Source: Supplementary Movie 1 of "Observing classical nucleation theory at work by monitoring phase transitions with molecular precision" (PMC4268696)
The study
The authors use atomic force microscopy (AFM) in liquid to watch purified glucose isomerase, a tetrameric bacterial enzyme from Streptomyces, assemble into two-dimensional crystals on freshly cleaved mica, with single-molecule resolution. No cells are present.

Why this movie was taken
It is part of the basic description of the 2D crystals and their defects, and follows one area of a crystalline self-assembled monolayer over time. The solution is 0.01 mg/ml glucose isomerase, 10 mM Hepes pH 7.0, 50 mM MgCl2. Single panel, tapping-mode AFM, no fluorescent marker; the orange colour scale is false colour, probably height (brighter = higher), but the paper gives no scale. The repeating units are enzyme molecules, with a lattice spacing of about 8.5 nm. Images are built up line by line, and molecules that move too fast are not resolved individually. Field 250 x 250 nm; 170 s between frames; about 16 frames. No clock or scale bar is visible in the frames seen.

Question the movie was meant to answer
How do the arrangement of molecules in the layer and its defects compare from one image to the next, and where are any differences found?

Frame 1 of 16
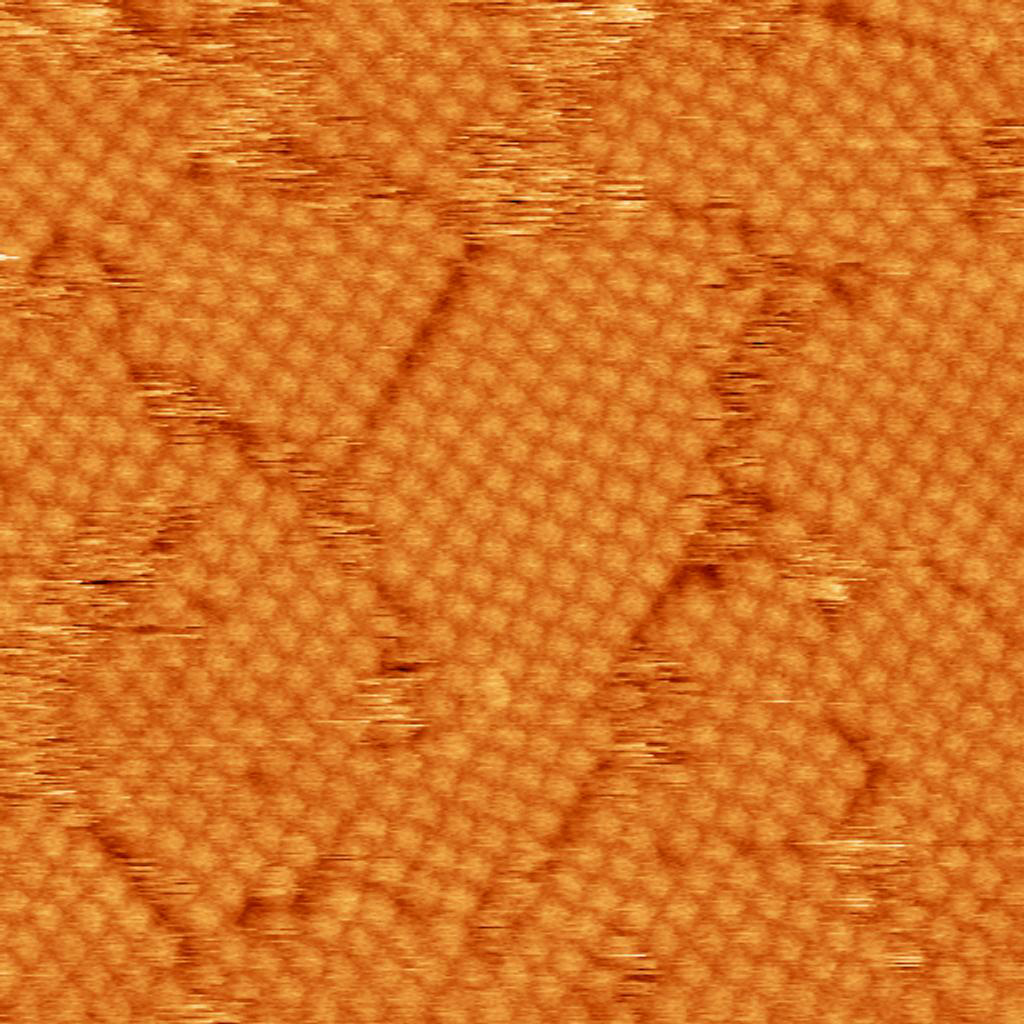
Glucose isomerase tetramers cover the mica as a nearly complete single layer, and each bump in the lattice is one enzyme molecule. In the bacterium this soluble enzyme interconverts sugars such as xylose and xylulose, but here the molecule serves as a building block. At pH 7 both the acidic protein and mica carry negative charge, so the abundant Mg²⁺ probably bridges them, holding tetramers loosely enough to move and find lattice contacts. The order then reflects a balance between protein–protein and protein–surface binding. The experiment asks whether molecules stay put once packed, and whether defects persist, move or heal.

At this moment the layer is a patchwork of well-ordered domains. Inside them, tetramers are resolved one by one in regular rows, so they stay in place while the tip passes. Between them lie two kinds of defect. Narrow, straight grooves follow the molecular rows and look too thin to hold another tetramer; the clearest tapers until the two sides nearly meet, suggesting neighbouring domains that are slightly out of register. Wider gaps are streaked instead, probably because they contain loosely bound molecules that move between scan lines, although unstable tip contact could contribute. One frame cannot show whether these mobile molecules exchange with the lattice.

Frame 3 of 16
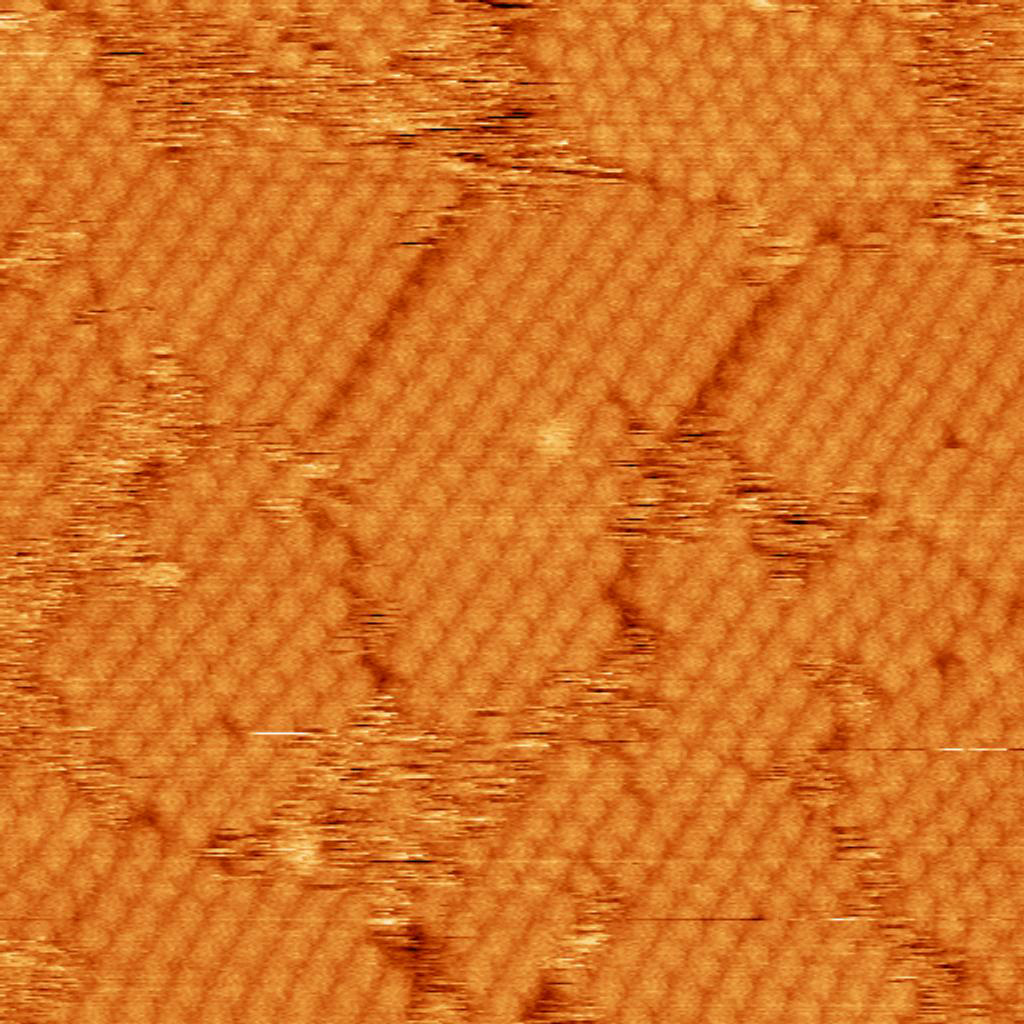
Tetramers at domain edges are leaving and joining the lattice, while those in the interiors stay packed. Over these two scan intervals (340 s), the central domain loses its lower end: rows that were resolved molecule by molecule give way to a wide streaked gap, most of the loss coming in the last interval. Along the upper part of its opposite boundary, the ragged, streaked edge straightens into a narrow groove, probably because mobile molecules found lattice sites there. Edge tetramers have fewer neighbours, so they should be easiest to release; whether they diffuse along the mica, go into solution or are partly dislodged by the tip is not shown.

The tapering groove persists, as expected for a misfit that no single molecule can fill. Pits about one molecule wide in the right-hand domain are probably vacancies. Neighbouring molecules on the same scan lines remain sharp, making general tip instability a weaker explanation for the streaks. The more row-like texture probably reflects altered tip imaging rather than rotated molecules.

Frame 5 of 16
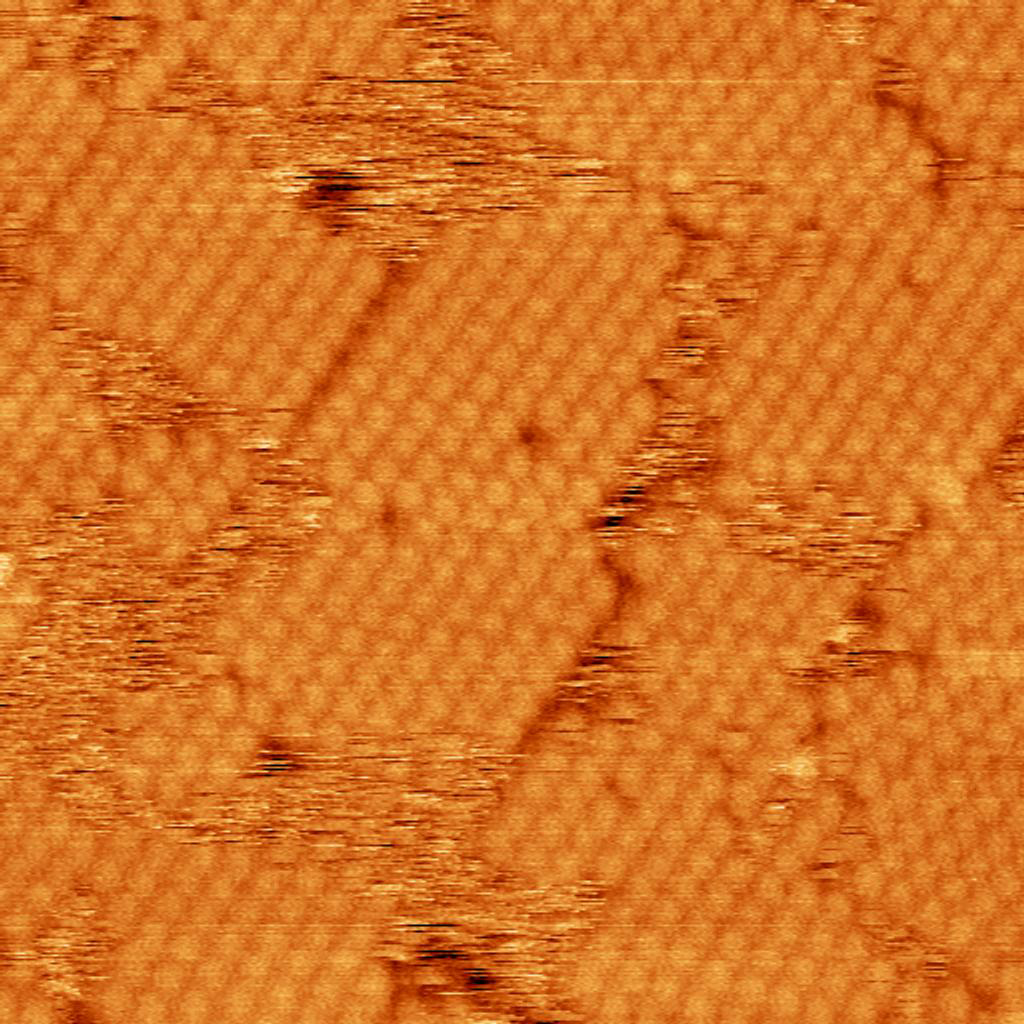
Enzyme molecules keep rearranging at the boundaries, and this time two lattices merge in part while others erode. The central lattice regrows downward over part of its lost end, and within the first 170 s it replaces the seam to its lower-left neighbour. Its rows now cross that line, leaving only a short groove farther into the neighbour, whose far side gives way to streaked, mobile material. Probably molecules near the seam were released and re-bound in register with the central domain, though small shifts of the intact lattice cannot be excluded.

The groove on the central domain's right does the opposite, opening into a streaked channel, so such misfits are less permanent than I suggested. At the upper right, a wide gap has narrowed to a groove.

Inside the central domain, a single protruding site becomes a pit in the next scan and stays empty, after allowing for slight drift. A second pit, faint in that scan and clear in this one, opens about 40 nm away. Probably a molecule left each site, the first poorly seated, perhaps helped by the tip. Most surrounding molecules remain packed, held by a full set of neighbours.

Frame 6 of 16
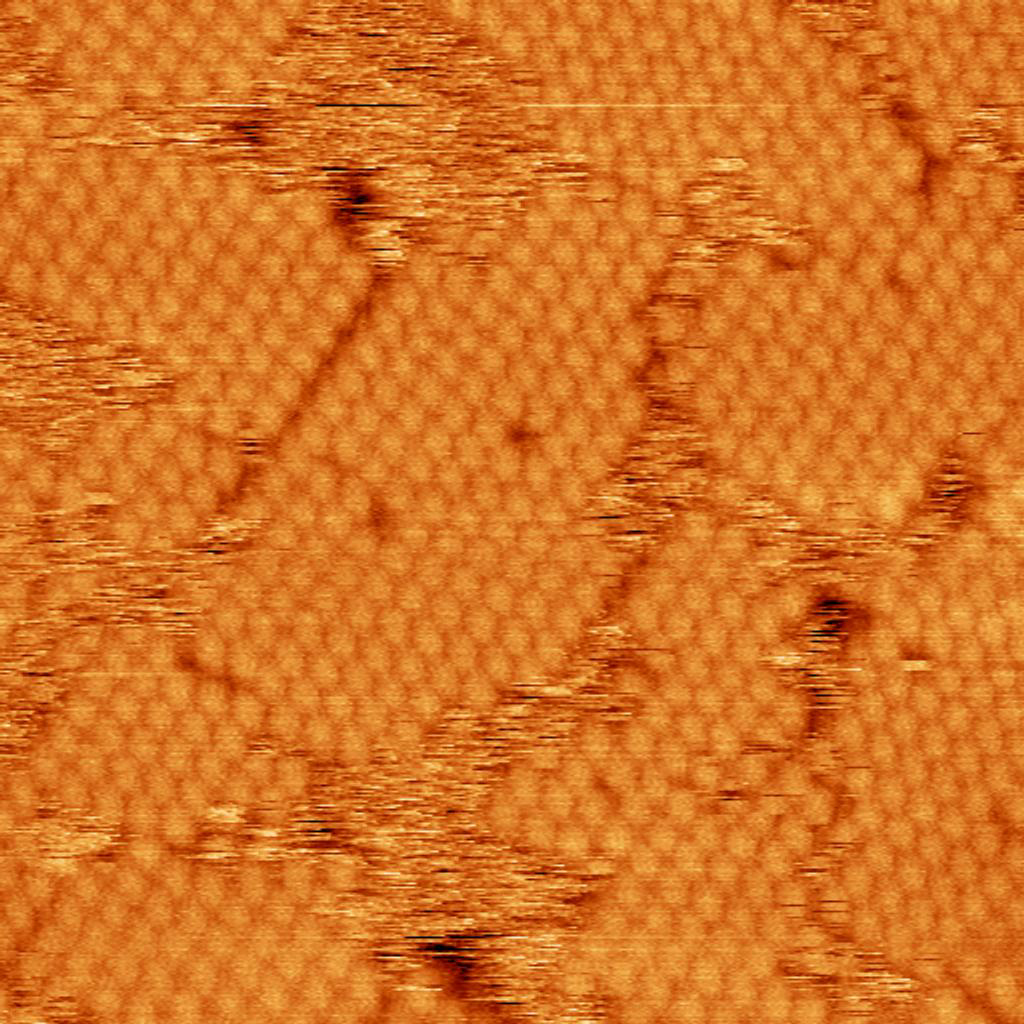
The enzyme layer keeps trading molecules at its boundaries, with order gained on one side of the central domain and lost on the other. On its left, streaked mobile material gives way to packed tetramers, so the narrow groove now runs farther down between the two lattices. The lower-left lattice also regains resolved molecules, yet the short groove beside the central domain persists, so the two are still joined only in part, or the join is strained.

On the right, the lower groove opens and the adjoining corner of the central domain dissolves into the gap below. Another streaked patch appears near the domain's upper right. Molecules may be redistributing locally or exchanging with solution; unchanged coverage cannot be assumed.

The central domain's two pits stay at the same lattice sites after slight drift. A vacancy in the right-hand lattice behaves differently: it reads empty over some scan lines and tall over those just below, as if a molecule landed while the site was being imaged. Packed neighbours should block access along the surface, so it probably came from above, and such refilling may be slow. Individual molecules reappear where rows dominated before, supporting a tip effect rather than rotation.

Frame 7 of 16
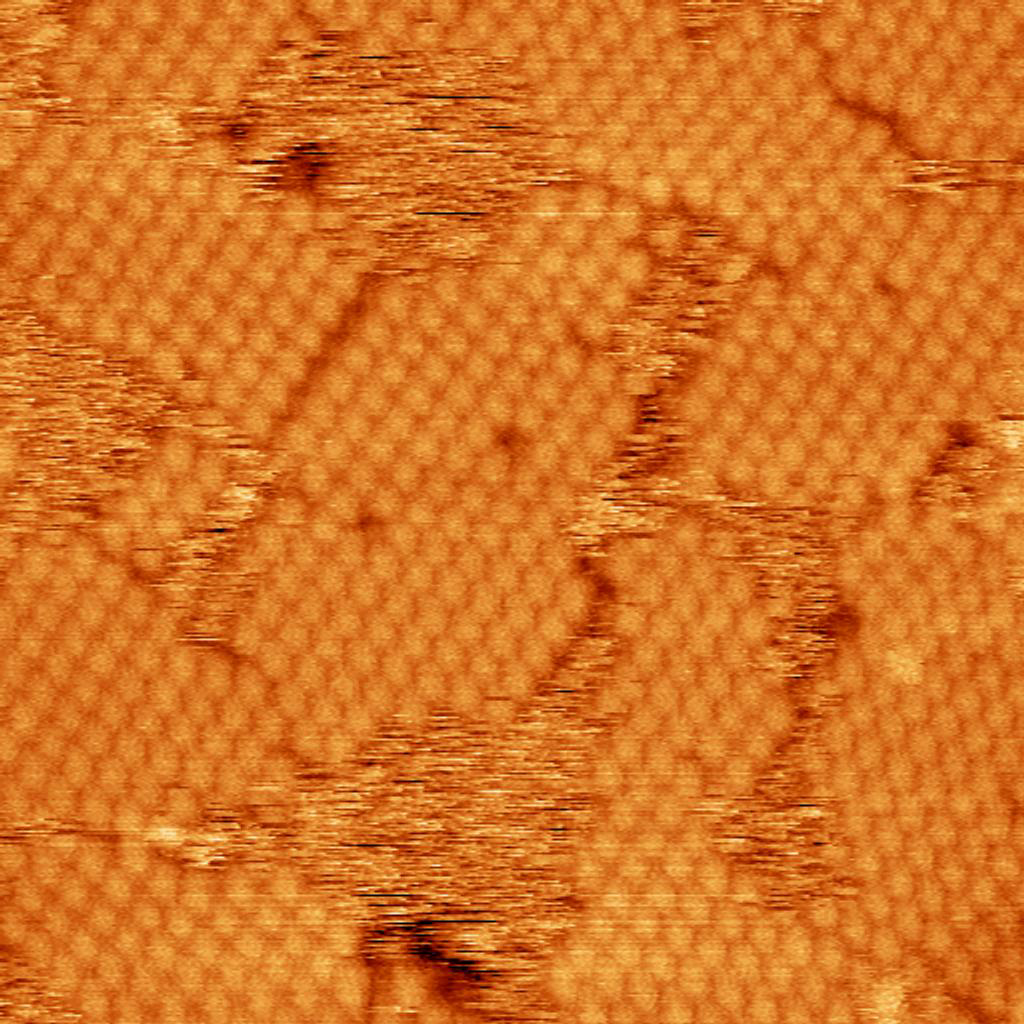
Attachment and loss continue together at the domain edges, and gains made in one scan are not secured. The packed molecules that had extended the left groove downward have partly given way to streaked, mobile material, leaving the lattice there as a small peninsula. Just below, the lower-left lattice grows into a formerly streaked area, yet the short groove beside the central domain remains, so the two are still imperfectly joined.

To the right, resolved tetramers now bridge part of the gap between the upper and lower right-hand lattices, while the domain between that gap and the central domain erodes along both sides. Its left edge retreats by up to about three molecules. Nearby molecules may supply the growing edges, but exchange with solution is equally possible.

The central domain's two pits keep their lattice sites after slight drift, neither filling nor migrating. The vacancy in the right-hand lattice is now occupied: a whole molecule stands at the same site, taller than its neighbours, so it may be poorly seated. Turnover remains greatest where tetramers lack neighbours, although the tip may help release them.

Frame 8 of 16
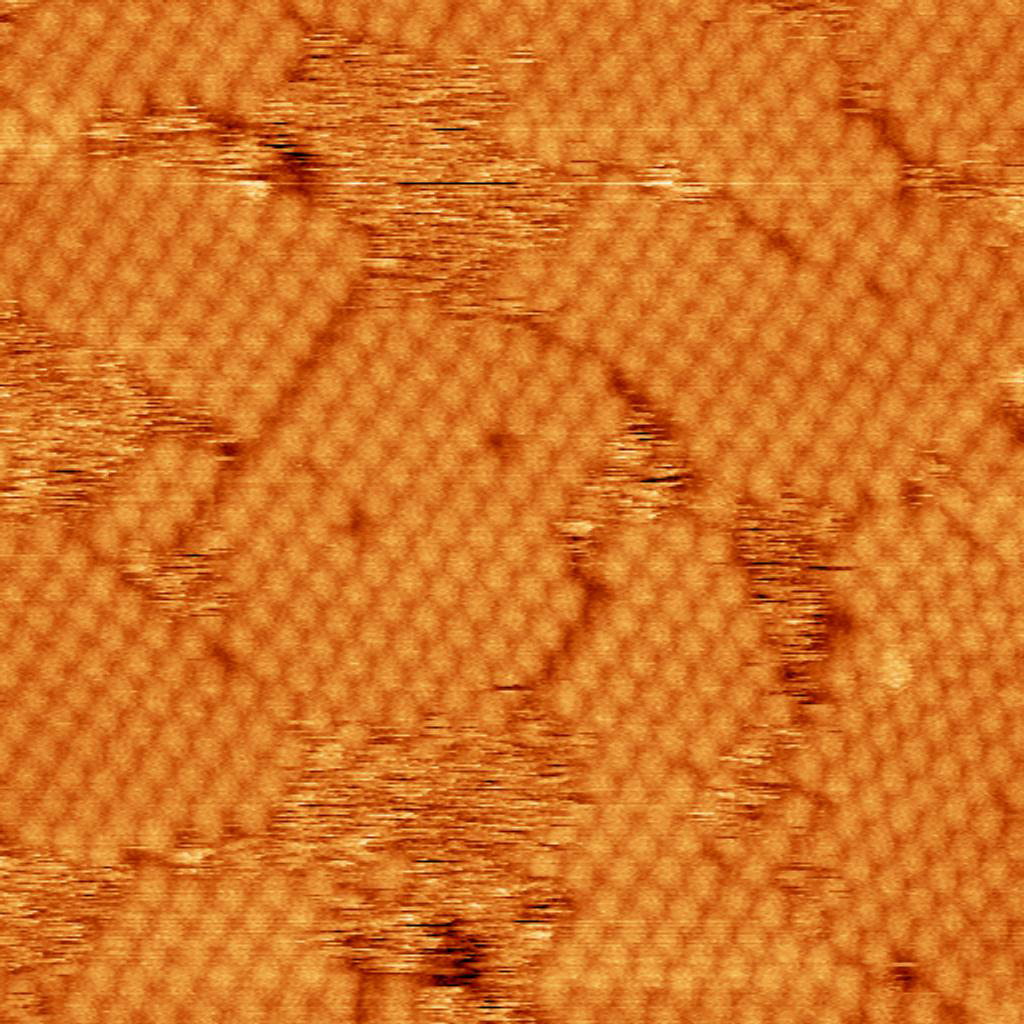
The two lattices meeting at the central domain's upper right are changing their shared boundary, and the right-hand one gains ground. Its packed tetramers now fill most of the streaked channel and part of what was the central domain's corner, so a narrow groove lies several molecules farther into the central domain. Corner molecules probably detached and re-bound in register with the larger neighbour, although a small collective shift of intact rows could look similar at 170 s per image.

Elsewhere, mobile material becomes ordered in two places: the groove along the central domain's lower right narrows again, and the lower part of the channel farther right largely fills with resolved molecules. On the left, the peninsula and its groove re-form. Order is lost at the lower left, where packed lattice becomes streaked, so this is not uniform healing.

The central domain's two pits still keep their sites. Boundaries can therefore move by several molecules while these interior vacancies remain unfilled.

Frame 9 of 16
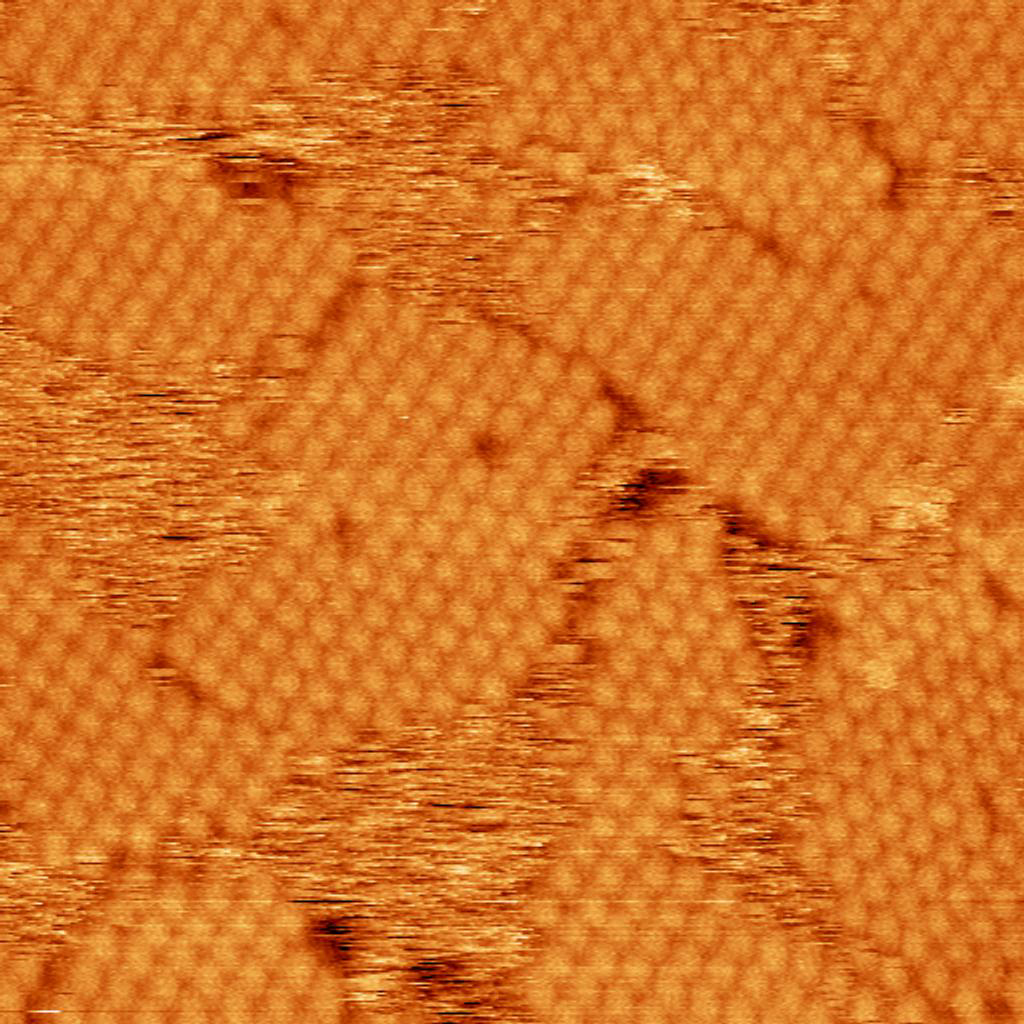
Loss outweighs attachment along several edges of the central lattices in this interval. The small peninsula on the central domain's left dissolves, and the tip of the upper-left lattice goes with it, so mobile material now reaches the central domain directly. A peninsula exposes molecules on several sides and gives each few neighbours, which probably explains why it keeps forming and failing.

The lattice to the central domain's right is also trimmed from both sides: its left groove opens into a streaked channel, and the channel on its right extends downward, undoing the order gained there in the last scan. The dark patch at its upper end may be bare mica.

Attachment continues elsewhere. The top lattice grows into the gap below it, and the central domain's lower-left corner fills in, meeting its neighbour along a clearer groove, so that merger remains incomplete.

The central domain's two pits keep their sites, although one is fainter. Its interior stays packed while its surroundings are reorganised, though tip-assisted release remains possible.

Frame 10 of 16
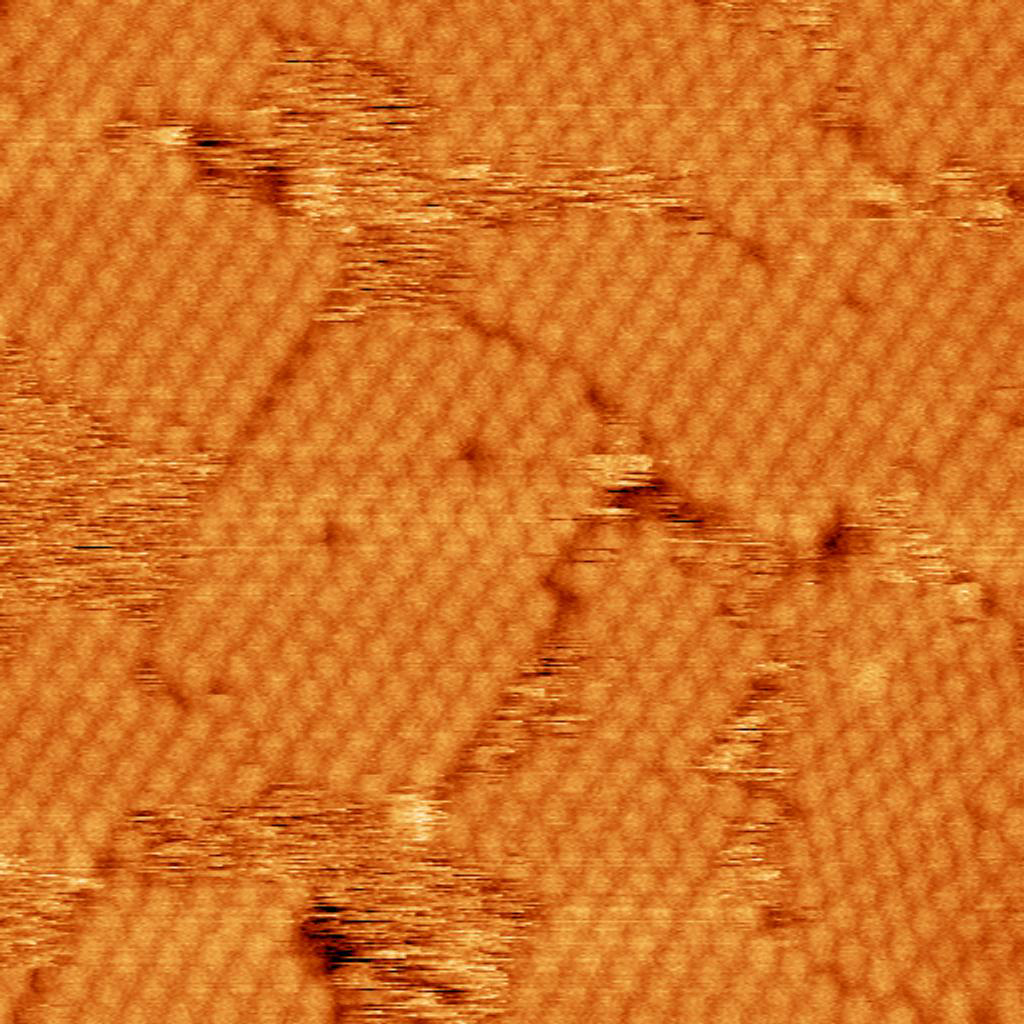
Attachment now outpaces loss around the central lattices, reversing the previous balance. The lattice to the central domain's right gains packed tetramers on both flanks. On its left, the channel narrows to a kinked groove with a streaked stretch below. On its right, molecules bridge much of the channel, leaving separate mobile pockets. The central domain also advances into the gap below, and the upper-left lattice regains its tip, re-forming the groove between them. Such narrow misfits probably remain because each side grows in its own register until no full molecular site is left.

Order also spreads into the left end of the top gap, but the top lattice becomes streaked just above, and the lower-left lattice loses its lower margin. The new order could draw on these nearby molecules, the mobile pool or solution.

The central domain's two pits still keep their sites, so even this strong regrowth at the edges does not refill them. The joined lower-left boundary likewise retains its short groove.

